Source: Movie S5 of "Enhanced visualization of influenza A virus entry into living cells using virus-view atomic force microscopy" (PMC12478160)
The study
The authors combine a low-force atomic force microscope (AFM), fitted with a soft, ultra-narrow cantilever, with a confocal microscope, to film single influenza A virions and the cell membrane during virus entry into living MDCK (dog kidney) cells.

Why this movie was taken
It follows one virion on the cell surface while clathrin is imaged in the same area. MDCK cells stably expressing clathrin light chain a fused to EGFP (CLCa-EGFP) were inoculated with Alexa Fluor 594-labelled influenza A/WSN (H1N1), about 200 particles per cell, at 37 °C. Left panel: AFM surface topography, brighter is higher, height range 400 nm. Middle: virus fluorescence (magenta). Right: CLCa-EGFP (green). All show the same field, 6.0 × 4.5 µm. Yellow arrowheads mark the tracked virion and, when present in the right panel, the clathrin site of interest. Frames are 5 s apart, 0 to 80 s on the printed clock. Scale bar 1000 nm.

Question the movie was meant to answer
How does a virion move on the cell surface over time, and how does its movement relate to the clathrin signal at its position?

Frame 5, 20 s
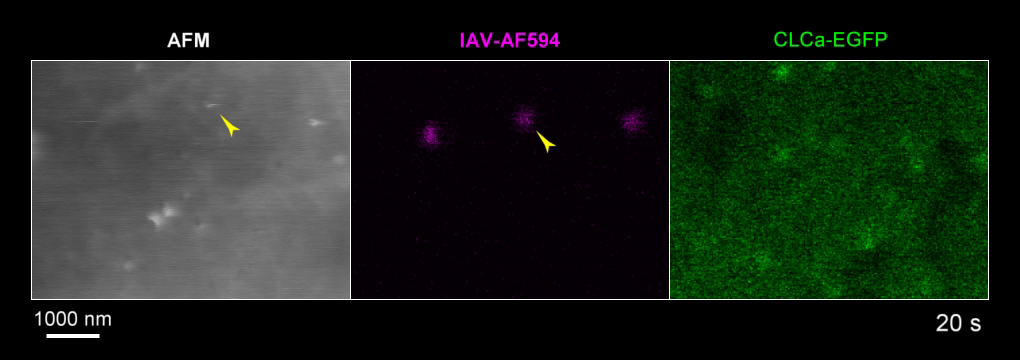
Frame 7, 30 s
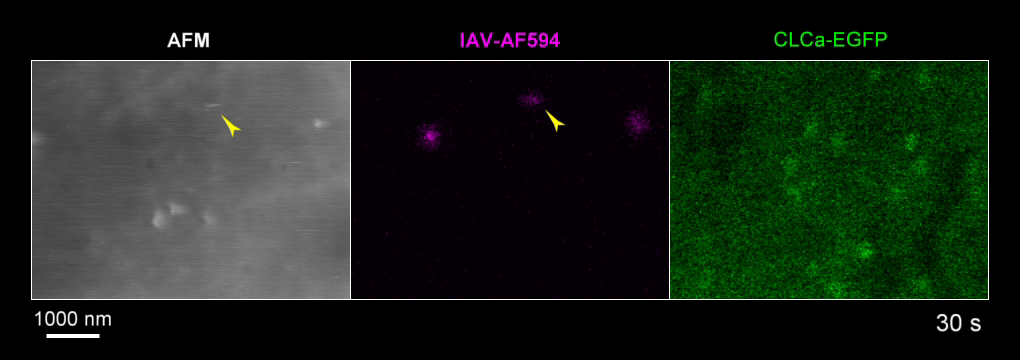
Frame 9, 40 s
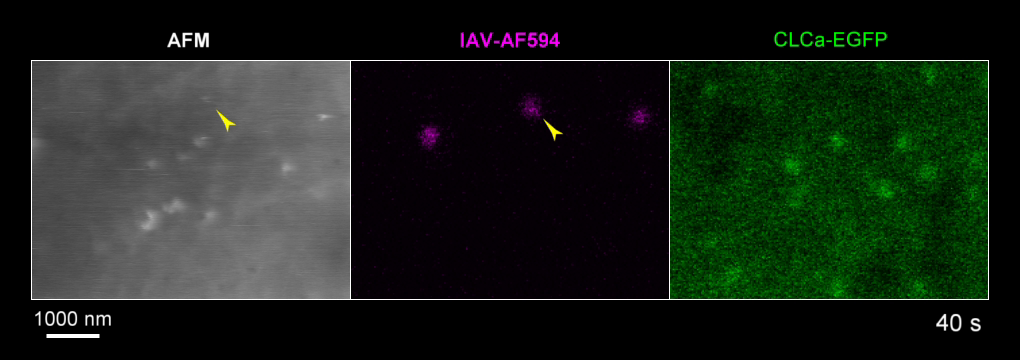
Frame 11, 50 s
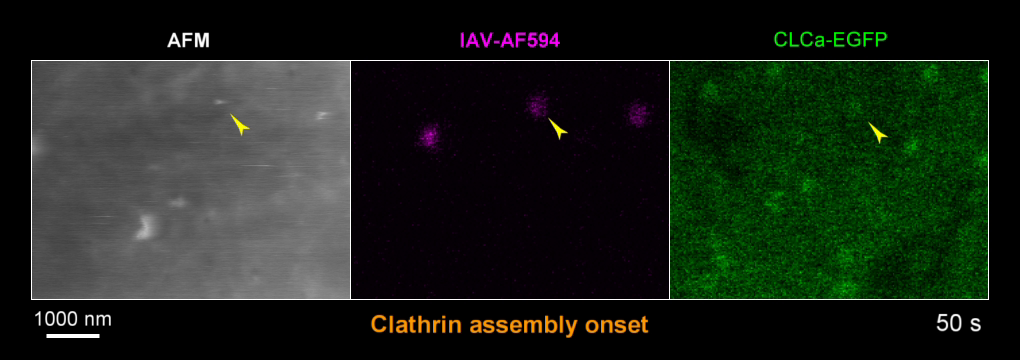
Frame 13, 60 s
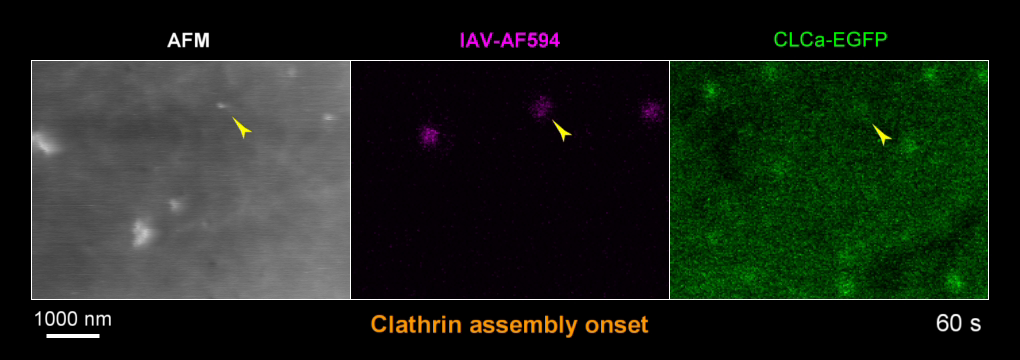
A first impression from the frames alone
Three separate clathrin sites swell, lose clathrin and flatten almost in step. At 40 s three bumps stand out, each on a CLCa-EGFP punctum. By 45 s the clathrin at all three is gone or nearly so while the bumps remain, and by 50 s the bumps are almost flat. The earlier notes treat these as independent pits, but the shared timing within one or two 5 s frames is itself unexplained. At least two other puncta visible at 40 s show no bump, so the whole surface did not change together. A local actin or phosphoinositide pulse, or a shared drop in membrane tension, could make several mature pits close together (inference). Three events could also coincide by chance. The burst comes just before the tracked virion pauses and gains clathrin, which may be coincidence.

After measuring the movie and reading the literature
Three pits closed together, possibly by chance
Three virus-free clathrin pits on one cell each raised a small membrane bump and lost much of their clathrin in the same 5-second step; each bump resembles the known way such pits close, and one short movie cannot show that the shared timing is more than chance.

What one movie cannot settle comes first: there is no actin, lipid or tension readout, frames are 5 s apart, and only one other clathrin movie was opened. The cause of any shared timing is untested.

Clathrin-coated pits gather clathrin for tens of seconds, close, and shed the coat. A small bump often rises beside a pit and covers it. The first reader saw three bumps at 40 s and asked whether one signal had closed three pits together.

All three sites are real. Each bump sits on a clathrin spot, 1.0 to 2.5 µm apart. From 40 to 45 s clathrin falls 54 to 9, 54 to 6 and, less sharply, 39 to 19. Bump timing is looser: one starts at 35 s and is flat by 50 s, while two start at 40 s and are still about 30 nm high at 50 s. Virion spots are steady and six of eleven followed clathrin spots persist, so a focus jump is unlikely. Two bump-free spots lost clathrin in the same step, and an unselected count finds a larger step later: 5 of 9 lost at 60-65 s, against 4 of 13 at 40-45 s.

Is this more than chance? The evidence is mixed. In this movie, dispersion of clathrin endings gives P 0.12-0.13 in one analysis and 0.007-0.092 in another. The six bump onsets are over-dispersed, P=0.02. No S7 window, 0 of 128, contains so large a step, although S7 has fewer endings per field. Against a shared signal, endings are not clustered in space and time (P 0.26-0.56). S7 shows no clustering across 97 endings (P=0.33), and bumps in four other movies show none. At this movie's rate, three onsets within two neighbouring frames would occur in 45% of recordings this short. The dispersion test would miss moderate synchrony.

The single-site event is known. The paper says similar bulges close virus-free pits from one side and shows one from this cell in SI Fig. S9, with averages in SI Fig. S12 and volumes in Fig. 4D. COS-7 work found the same actin-dependent capping in 54.9% of pits (PMC5953504), and about 10% of pits close without a visible bulge (PMC10393992). No passage I read compares timing between pits.

I conclude that three ordinary closings most likely coincided, about 75%. A shared cortical pulse, about 15%, needs longer, faster recordings with an actin sensor.

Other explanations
1. Local actin, phosphoinositide or tension pulse making mature pits close together (about 15%). For: five losses among 11 followed puncta in one step, a second step with 5 of 9 lost, borderline over-dispersion, and a step larger than in any S7 window. Against: two of the five made no bump; six puncta in the same field persisted; bump onsets differ by a frame; no local space-time clustering (P 0.26-0.56) and none in S7. Untested: no actin, lipid or tension sensor.

2. Confocal focus or imaging artefact (about 5%). For: several puncta dim in one step. Against: six stayed, virion spots and noise are steady, and most lost puncta do not recover. B2's site regains clathrin (25-38) from 60 s beside a dark pit, which I read as a new pit (inference).

3. AFM tip triggering closure or a scan artefact (about 3%). For: the tip touches the surface, and a streak crosses B1 at 35 s. Against: bumps span many scan lines, last 2-3 frames and sit on clathrin.

4. Signal linked to the nearby virion (about 2%). The virion gains clathrin from 50 s, about 10 s later: one coincidence in one movie, untestable.

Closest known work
Nearest: PMC12478160 (source, opened): the same sequence at single virus-free pits in the same cell. Left over: only the shared timing at three sites, which is not shown to exceed chance.

PMC5953504 (opened, passages): COS-7, AFM plus confocal. An actin swelling 38 ± 10 nm high caps the pit in 54.9% of events (113 pits); closing takes 23 ± 13 s; CK666 and cytochalasin B nearly abolish it. Same per-site event; differs in cell type, temperature (28 °C) and 10 s frames. It notes the AFM and confocal scans were not exactly synchronised. No timing between pits in the passages read.

PMC10393992 (opened, passages): CIP4 and actin drive asymmetric closing in about 70% of pits; about 10% close with no detectable bulge, which could cover the two bump-free losses. No timing between pits in the passages read.

Searches for synchronised, clustered or wave-coupled pits returned no direct match. I recall work on cortical waves with rhythmic endocytosis in mast cells; it was not found or checked here.

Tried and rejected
Focus jump, bleaching or repeated frame: unlikely. Matching SI Fig. S9 to any of the three sites, a site near (257,12) or one near (175,155): no convincing match. Clustering of bump onsets in S1, S4, S7, S8: none significant; the lowest values were S8 after EIPA, near pairs P=0.075, and S1, Fano P=0.094. S1 frame 23 gave four detections in one frame, but they lie among large moving ruffles, so it is not evidence of pit synchrony. S7 green channel with the drawn trajectory removed: no clustering. Local space-time clustering of clathrin ends in the main movie: none.

